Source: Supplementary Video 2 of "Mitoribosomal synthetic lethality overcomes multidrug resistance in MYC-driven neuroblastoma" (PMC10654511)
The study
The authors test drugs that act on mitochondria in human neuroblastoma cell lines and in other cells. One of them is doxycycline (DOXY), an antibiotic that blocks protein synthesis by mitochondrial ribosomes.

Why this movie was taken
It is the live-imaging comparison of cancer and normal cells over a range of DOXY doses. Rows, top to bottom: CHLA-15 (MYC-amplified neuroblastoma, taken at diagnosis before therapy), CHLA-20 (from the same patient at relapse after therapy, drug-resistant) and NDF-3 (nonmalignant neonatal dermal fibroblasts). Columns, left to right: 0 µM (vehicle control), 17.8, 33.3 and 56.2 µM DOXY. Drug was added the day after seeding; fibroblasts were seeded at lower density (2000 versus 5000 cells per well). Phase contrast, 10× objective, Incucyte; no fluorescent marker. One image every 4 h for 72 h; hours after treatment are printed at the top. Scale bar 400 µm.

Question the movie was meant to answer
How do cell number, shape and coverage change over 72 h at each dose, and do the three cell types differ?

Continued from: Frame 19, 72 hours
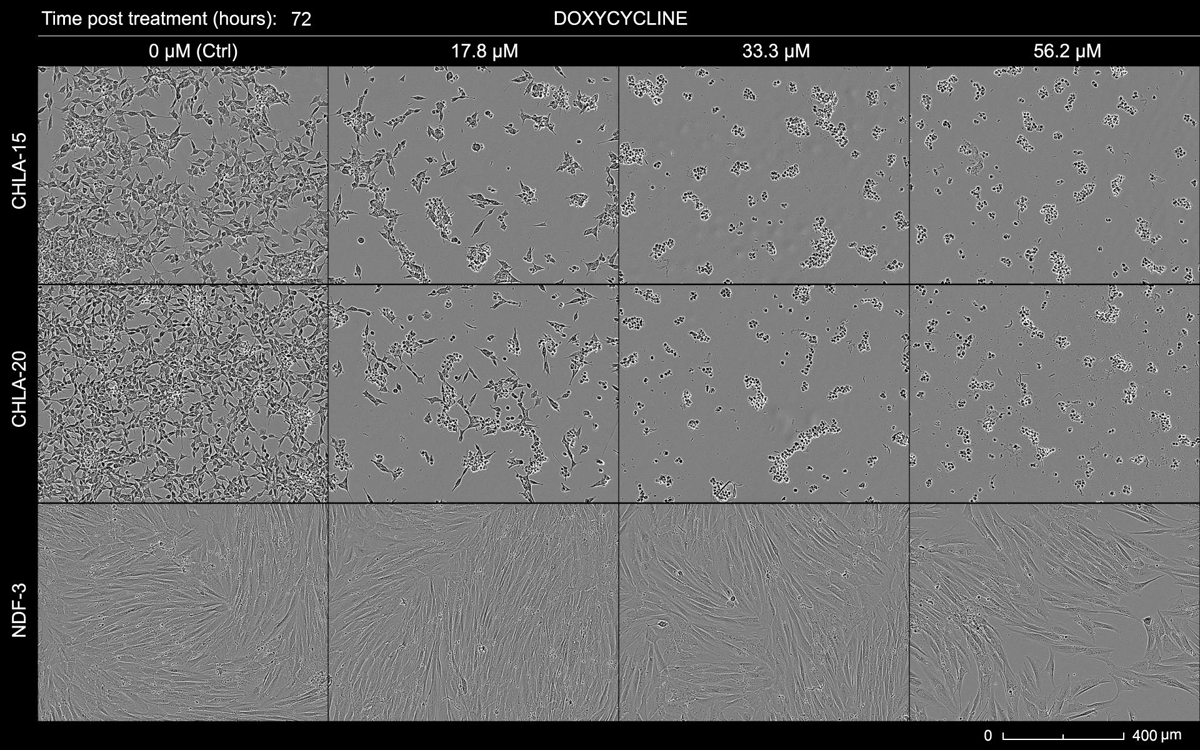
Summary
Doxycycline blocks translation on mitochondrial ribosomes, so respiratory complexes should run down gradually as existing ones turn over or are diluted by division. The cells' delayed response fits this, though no mitochondrial readout was taken. Through 12 h, cells of all three types spread at every dose. At 56.2 µM, neuroblastoma cells retract their processes from about 16 to 24 h; CHLA-20 is almost all rounded by 36 h and CHLA-15 by about 44 h. At 33.3 µM, CHLA-20 collapses mainly between 28 and 44 h, while CHLA-15 follows by about 52 to 60 h. At 17.8 µM, both lines stay spread and motile but stop expanding, and from about 52 h they gather into mounds and cords with more rounded cells and bare substrate. Control CHLA-20 expands from about 32 h to near confluence; control CHLA-15 gains no ground from about 12 to 44 h, then covers roughly nine tenths of its field by 72 h. NDF-3 fibroblasts form continuous aligned sheets up to 33.3 µM by about 52 to 60 h. At 56.2 µM they close some gaps by 32 h, then stall, staying elongated around a persisting gap.

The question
Partly to clearly. The movie clearly shows dose-dependent loss of neuroblastoma shape and coverage (24, 44 and 60 h) and fibroblast tolerance of 33.3 µM, a dose at which both tumour lines are collapsed (60 and 72 h). Relapse cells are not protected: CHLA-20 rounds up earlier than CHLA-15 at 33.3 and 56.2 µM (36 and 44 h), and both end alike. Cell number is answered only partly, because clumps and confluent sheets cannot be counted by eye. Death is likely but unproven, since the rounded cells mostly stay attached. The fibroblast comparison is limited by different seeding density and a dense start at 56.2 µM. Each condition is shown in one field, and selectivity narrows at the top dose.

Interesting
First, higher dose brings earlier collapse in each line: half of the loss of covered area comes at about 28 h (56.2 µM) and 34 h (33.3 µM) in CHLA-20, and at about 36 and 45 h in CHLA-15. In other cells, mitochondrial translation is reported to be already near its maximal inhibition at about 19.5 µM, which slowed lung cancer cells without causing apoptosis (PMC7063048). If that holds here, depletion alone should not speed up above 17.8 µM, so a second action at higher dose, such as metal chelation, may contribute. The timing is clear, the cause a guess. Measure MT-CO1 against nuclear-encoded SDHA over time, and test metal supplementation.

Second, CHLA-20 fills its control well sooner, as it also does in the vehicle wells of the study's other movie, and collapses sooner than CHLA-15 at both higher doses. Faster division may dilute respiratory complexes sooner. I am fairly sure of the order, less of the link. Track divisions, then slow the cell cycle before dosing.

Third, fibroblasts at 56.2 µM stop closing their gaps after about 32 h, although cells still move and elongate there. A granular patch in their densest region is not evidence of drug-induced death: it is present at 0 h and persists through 72 h. Partial growth arrest without much loss is the likelier reading, with moderate confidence. In other work, fibroblasts lost less mitochondrial translation than lung cancer cells at 19.5 µM (PMC7063048). Repeat with matched densities, a division marker and a membrane-impermeant dye.

